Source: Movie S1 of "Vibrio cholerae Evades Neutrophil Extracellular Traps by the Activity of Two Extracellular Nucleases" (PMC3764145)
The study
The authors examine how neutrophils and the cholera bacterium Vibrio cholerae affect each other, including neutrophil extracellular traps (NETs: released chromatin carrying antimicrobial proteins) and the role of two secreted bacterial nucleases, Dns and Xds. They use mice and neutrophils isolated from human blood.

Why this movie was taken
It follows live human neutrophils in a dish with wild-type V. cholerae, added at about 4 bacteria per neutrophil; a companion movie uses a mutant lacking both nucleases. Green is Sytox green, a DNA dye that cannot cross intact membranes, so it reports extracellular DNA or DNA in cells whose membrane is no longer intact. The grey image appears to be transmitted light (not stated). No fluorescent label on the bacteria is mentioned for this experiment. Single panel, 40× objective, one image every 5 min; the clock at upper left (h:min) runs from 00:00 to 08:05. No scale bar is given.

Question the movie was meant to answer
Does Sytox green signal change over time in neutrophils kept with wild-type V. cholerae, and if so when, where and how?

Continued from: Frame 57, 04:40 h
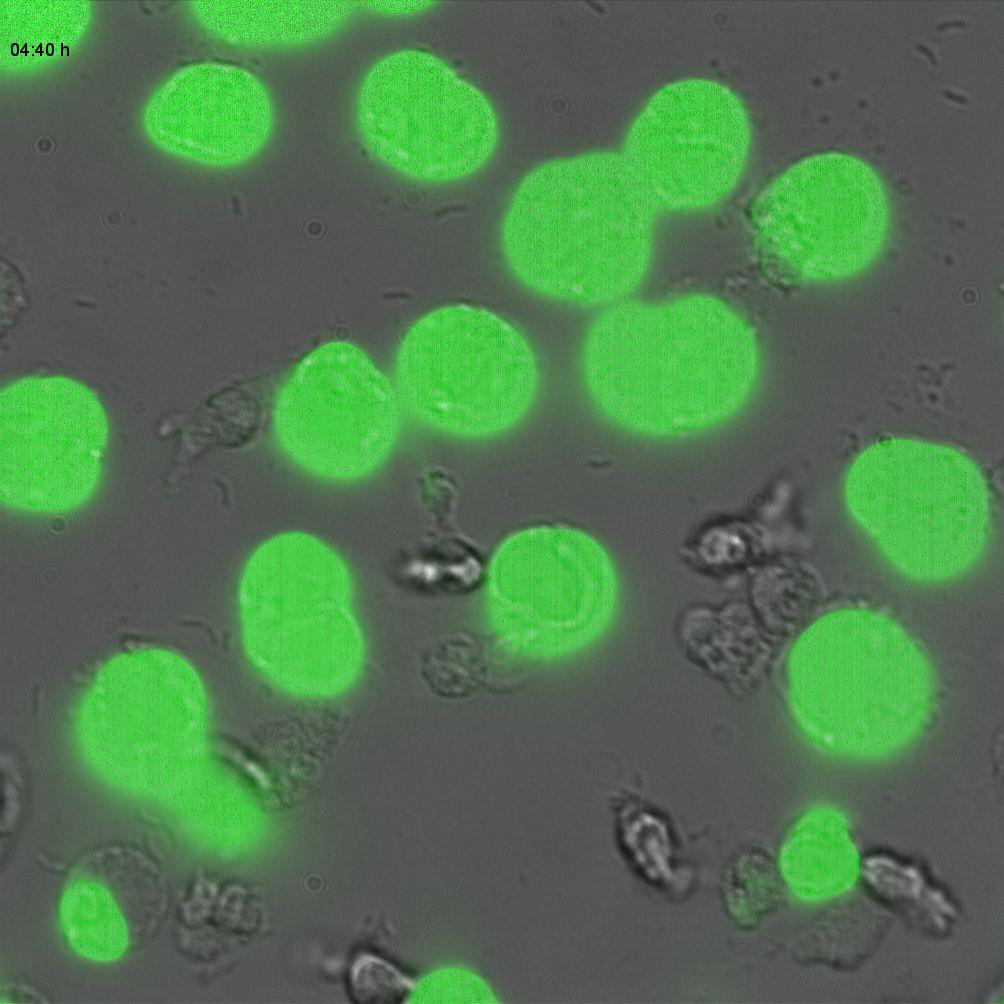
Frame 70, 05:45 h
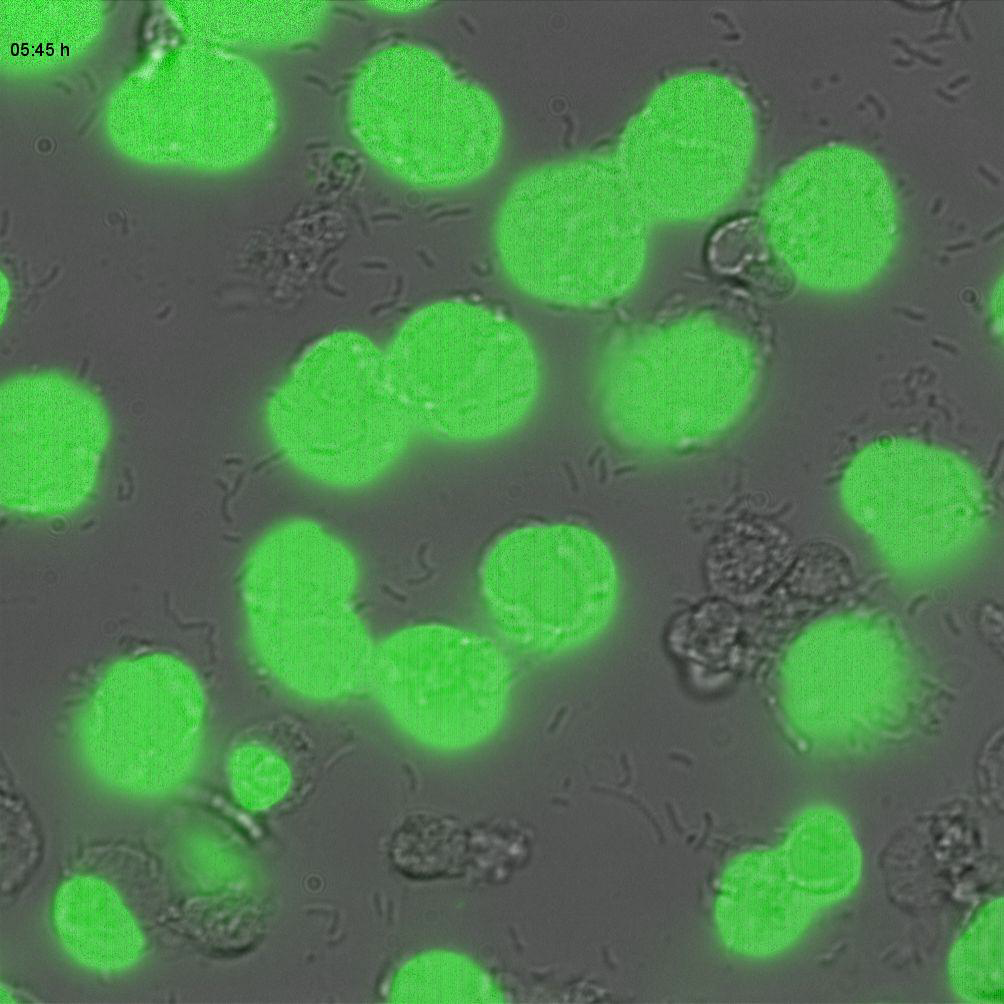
The surviving neutrophils are dying by two visibly different routes, as two near neighbours show. One, beside the central dead cell, rounds into a smooth disc by 05:00, is still unstained at 05:15 with coarse bodies inside, then fills with Sytox by 05:20 with no separate lobes. Its chromatin had probably decondensed before rupture, as in NETosis. The other becomes a granular disc by 04:50, leaks faintly, then stains as distinct lobes at 05:25 that fuse by 05:45: permeability first, swelling after. In the lower right, a faintly stained cell slowly brightens to full, so its earlier signal was probably a leak. Stained cells rise from about 21 to 28, some at the edges, so deaths continue.

Many more *V. cholerae* rods, some in short chains, lie between the cells, suggesting growth despite the neutrophils, though settling may contribute. Two swollen masses blur along one side from about 05:25 and shrink slightly by 05:45, and the smeared DNA in the lower left stays dim. This may be early nuclease digestion, but lifting out of focus remains plausible.

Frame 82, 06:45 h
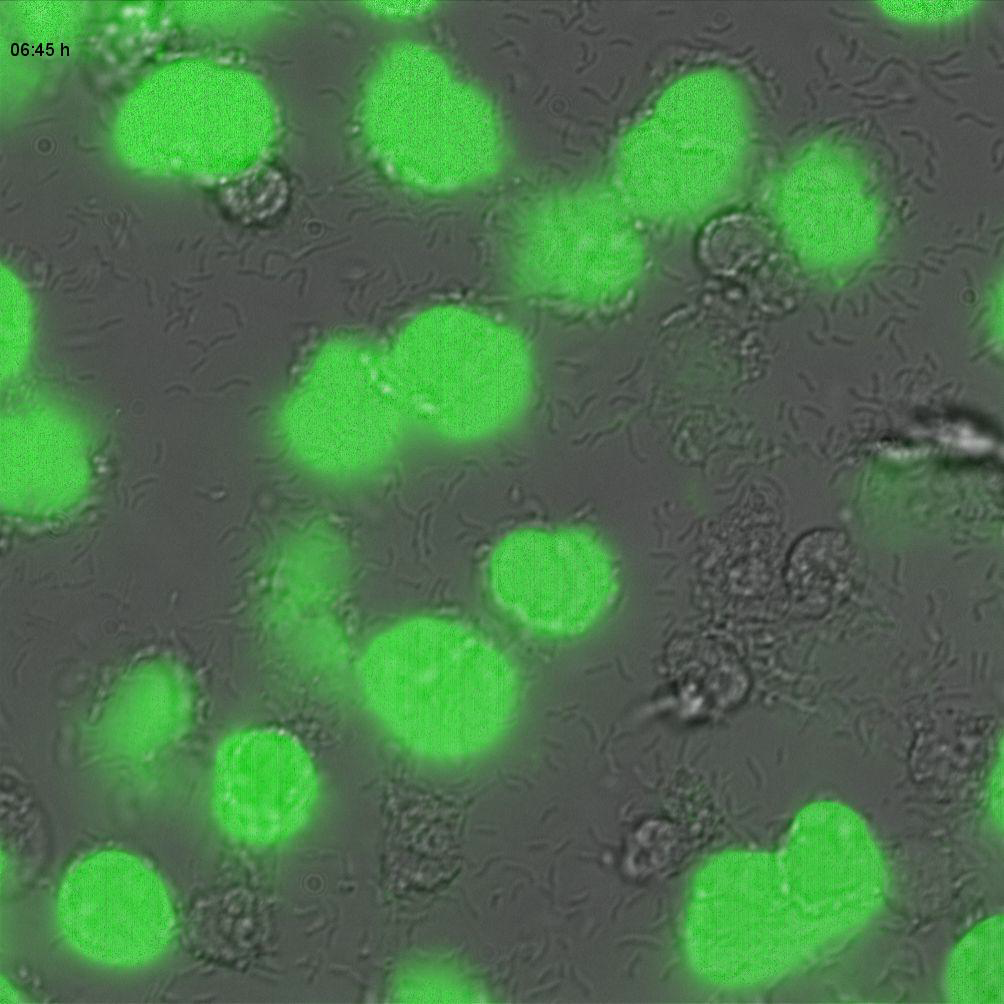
The balance at the chromatin has tipped from exposure to loss, probably because secreted Dns and Xds are now cutting the DNA into fragments that diffuse away. The two masses with blurred edges at 05:45 fade over about 40 to 50 minutes, one nearly gone by 06:35 and the other by 06:45. A third, to their right, is down to a haze by 06:45, and the two-lobed pair left of centre, a mass at lower left and two masses at upper right have begun to fade or shrink. *V. cholerae* rods fringe the masses and come into sharp view where the chromatin was, so defocus, which I kept open at 05:45, no longer explains the loss well. Many neighbours stay saturated, which argues against bleaching. Passive dispersal remains possible, and the nuclease mutant is the needed test.

Each mass decays on its own schedule, and younger ones still swell: a compact nucleus at lower left fills its cell by about 06:25, and the lower-right pair enlarges. Rods are denser, consistent with growth, while several unstained neutrophils remain and some still crawl.

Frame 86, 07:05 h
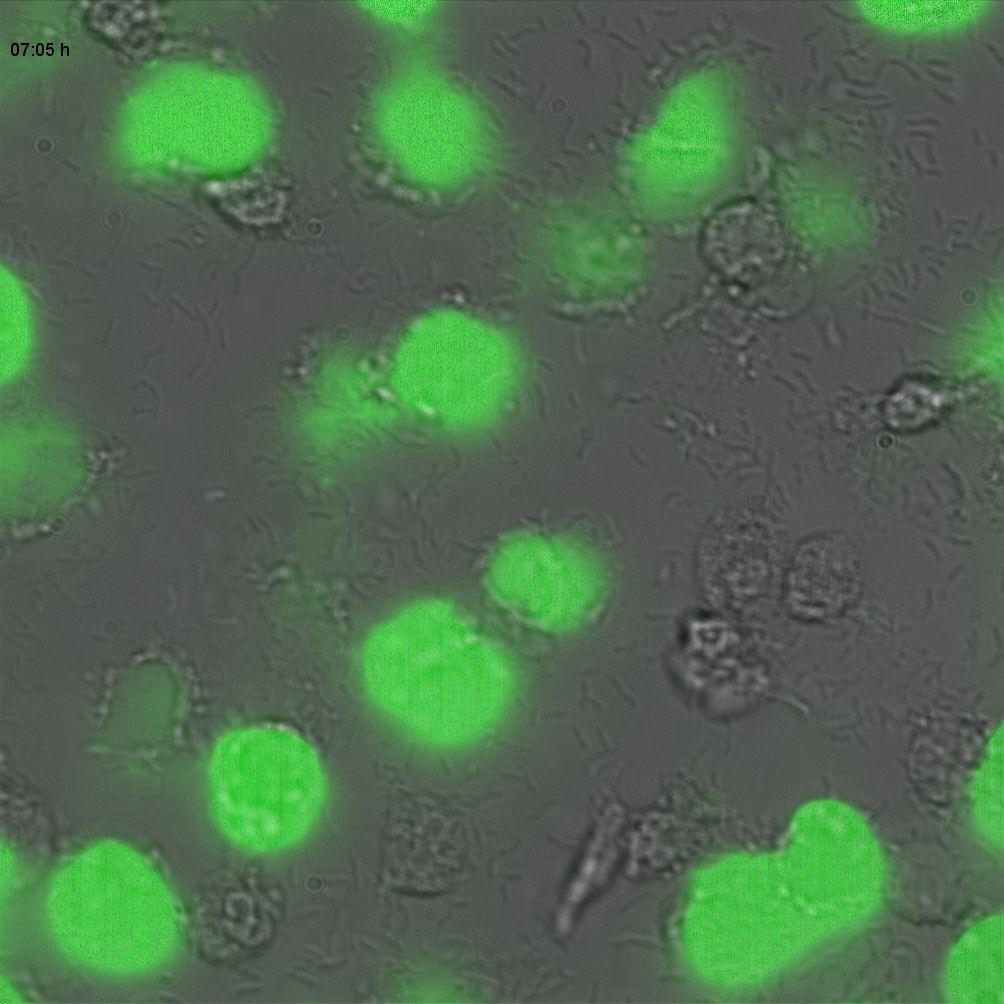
Chromatin loss is now spreading across most of the field, consistent with accumulating Dns and Xds digesting DNA faster than new deaths expose it. Since 06:45 at least six more masses dim or shrink: the two-lobed pair left of centre becomes almost invisible, and one partner of the fused pair above it fades while the other stays saturated. At lower left the rim of rods and debris holds its place while the DNA inside fades evenly over 20 minutes, so thinning in place explains this better than dragging or defocus. Other masses shrink from their edges, which could mean digestion from outside, or uniform loss in a dome whose thin margins desaturate first. Saturation probably hid earlier loss.

Exposure continues locally: a round nucleus at lower left still swells. I see no clear new permeabilisation. Some unstained neutrophils still crawl, one stretching into a thin, elongated shape. The flat, granular, nearly still ones are less certain: lack of Sytox does not prove they are healthy.

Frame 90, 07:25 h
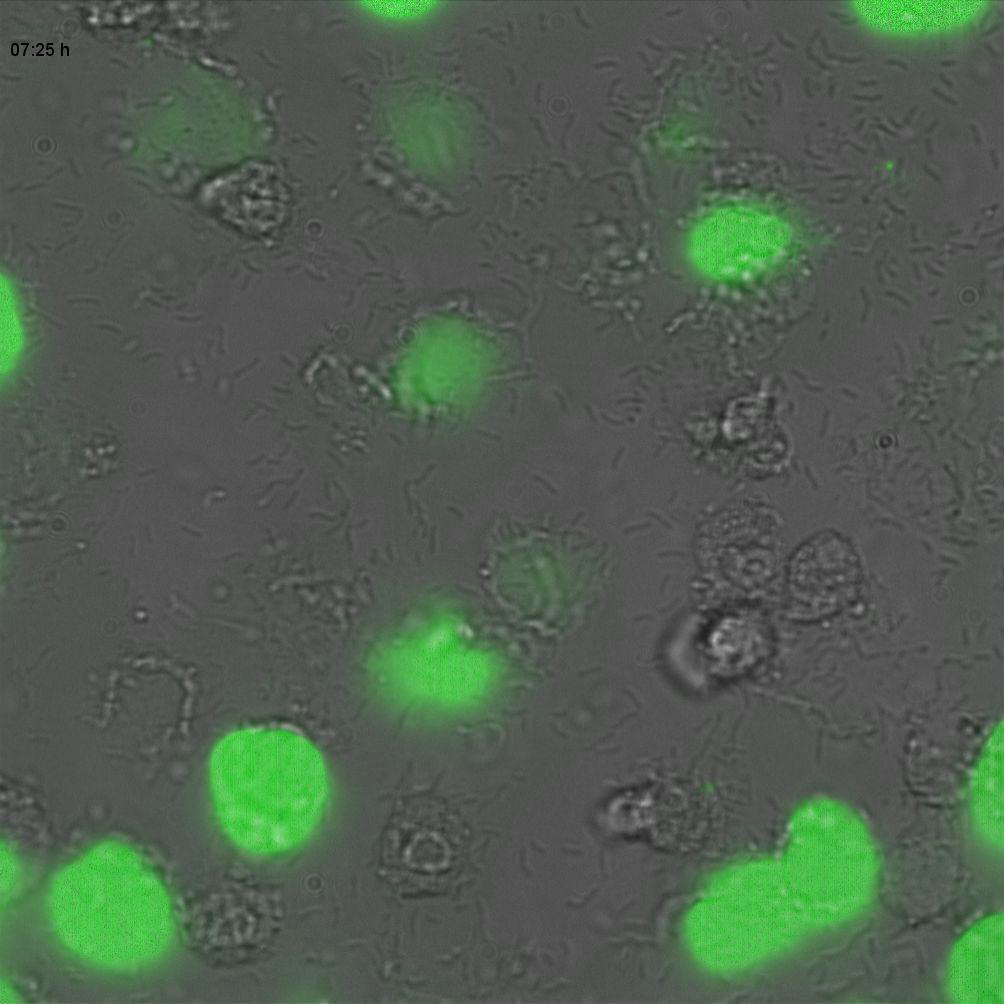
Chromatin loss is now overtaking exposure through the upper and central field, most likely because accumulating Dns and Xds are digesting DNA that has been open for some time. Five masses that were saturated at 07:05, three near the top and two near the centre, fade to a haze within about 20 minutes. The large central mass shrinks and thins, and the faint one at lower left disappears, leaving its rim of rods and debris as an empty shell. This looks faster than the earlier 40 to 50 minutes, although saturation hides when each loss began.

A new death provides an internal control. The round, unstained neutrophil among the fading upper-right masses fills with Sytox between 07:20 and 07:25, so dye is still available and its depletion cannot explain the dimming. No separate lobes are seen, which fits decondensation before rupture, though saturation could mask them.

Lower masses remain saturated, so digestion is uneven, perhaps reflecting DNA age or local nuclease. A few unstained neutrophils still crawl and change shape.

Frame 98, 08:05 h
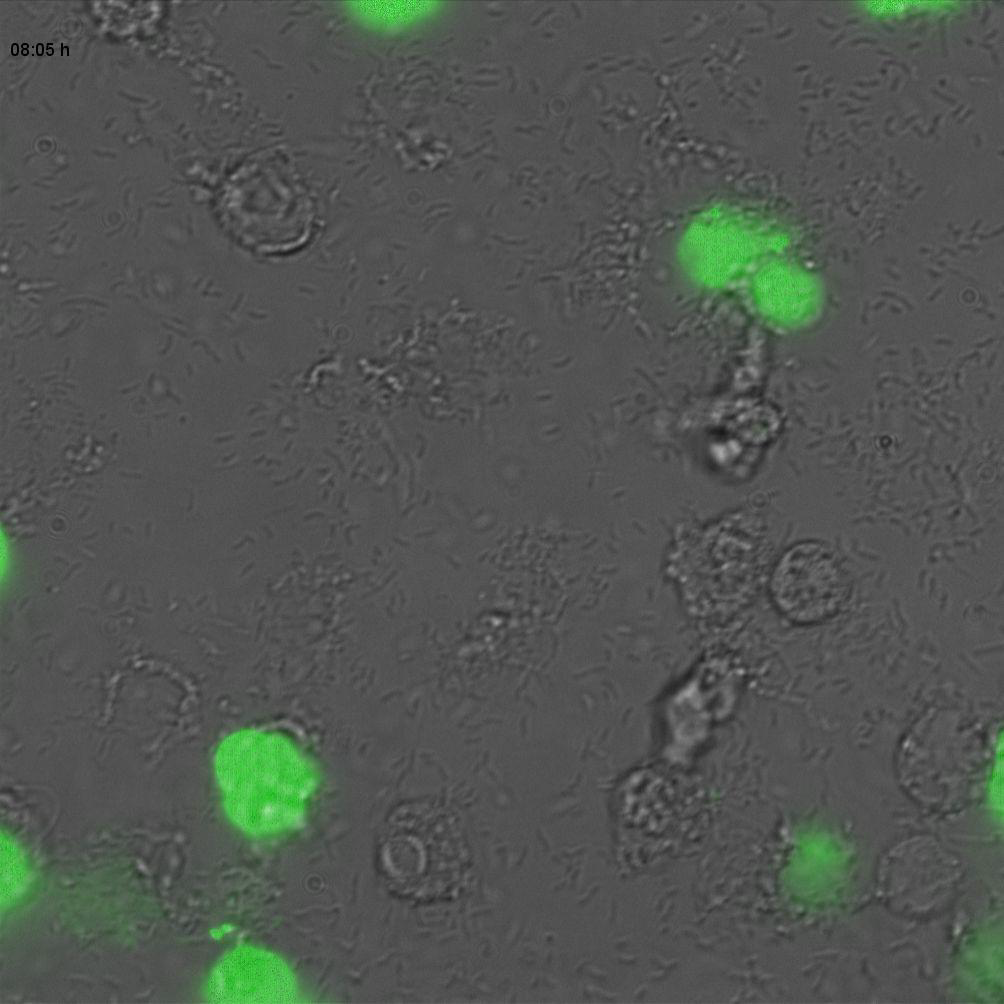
By the end, chromatin loss outpaces exposure, and most long-exposed DNA in the field has gone, as expected if Dns and Xds keep degrading it. The upper hazes and the large central mass vanish by about 07:45, leaving rods and granular debris. Loss now reaches the lower masses: one partner of the lower-right pair disappears while the other shrinks and fades by 08:05, and the large lower-left mass becomes a faint haze.

Exposure continues. A smooth, unstained disc at lower left is lost between 07:50 and 07:55 as a bright mass appears below it, followed by small DNA fragments, probably its rupture, although the mass could have entered from below. The cell that stained at 07:25 had a pale, rounded outline lying against it beforehand; from about 07:45 Sytox-stained DNA fills that outline, making a second rounded body. Chromatin may be herniating into a membrane bleb or an emptied neighbour. A live neutrophil reaches it only later, so pulling is unlikely to have started the split.

Several other unstained cells round up, resembling earlier pre-rupture cells, while a few still crawl. Sytox thus rises, then falls cell by cell; attributing the fall to nucleases needs the mutant.

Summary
Human neutrophils confront *V. cholerae*, lose membrane integrity and expose swollen chromatin, which later disappears. At 00:00 nearly all look intact and exclude Sytox. One cell stains by 00:05, probably already damaged; a wider wave begins around 00:55, giving about 10 stained cells by 02:25, 20 by 03:45 and 28 by 05:45. In many, nuclear lobes stain faintly, brighten over 15 to 35 minutes, swell and fuse into a smooth chromatin ball that overruns the cell; in a few, decondensation apparently precedes rupture and the cell fills with dye within 5 minutes. NETosis-like release and lysis may coexist. I saw no clear NET strands.

Survivors crawl and tug at the dead while rods, first recognisable around 03:15, become denser, consistent with bacterial growth. From about 05:25 some chromatin edges blur. Total signal peaks near 06:15; by 06:45 individual masses are vanishing, and by 08:05 most long-exposed DNA has gone, although new deaths continue. In other work Dns is an endonuclease and Xds an exonuclease (PMC6746945), which offers a likely explanation: slow exposure comes first, then digestion overtakes it as bacteria and probably nucleases accumulate.

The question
Yes. Sytox signal appears, expands and then falls, cell by cell. It is absent at 00:00, present in four cells at 01:20, and widespread as compact nuclear and swollen chromatin masses by 03:45. At 06:45 many masses remain saturated while others are faint; by 08:05 only scattered signal remains, about 11% of the peak, mostly from later-exposed or slower-decaying DNA. A cell that newly stains at 07:25 shows that dye depletion does not explain the loss.

The movie answers when, where and how the signal changes clearly, but the cause only partly. The companion movie of the mutant lacking both nucleases supports digestion: its neutrophils also stain and swell and its bacteria also become dense, yet about 79% of its peak signal remains at 08:05. Some mutant masses blur and dim from about 07:45, so a slower, nuclease-independent loss or a focus change may contribute. Only one field of each is available, Sytox cannot distinguish NETosis from lysis, and saturation hides early loss.

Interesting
1. Neutrophils appear to die in two orders. At 03:45 two still have compact, stained lobes inside visible cytoplasm; others, filling by 04:00 and 05:20, seem to decondense before staining. This could reflect toxin lysis alongside NETosis. Moderately sure. Test with a permeant DNA dye plus a membrane reporter, toxin mutants and NETosis inhibitors.

2. Chromatin vanishes while a rim of rods and debris persists, as in the lower-left ring at 08:05. Bacteria may bind a protein or membrane remnant that outlasts DNA. Rods also fringe the persisting masses in the mutant movie, so their gathering does not need the nucleases. Sure of the rim, unsure of its composition. Test with labelled bacteria, elastase, histone and membrane stains, and added DNase.

3. Some late unstained neutrophils still move, but others are pale discs, one with a large ring-like internal body. These could be resistant cells, vacuolated or pre-rupture cells, or ghosts whose DNA was digested. Low confidence in any one. Test with a viability dye, membrane and nuclear labels, and hemolysin and nuclease mutants.

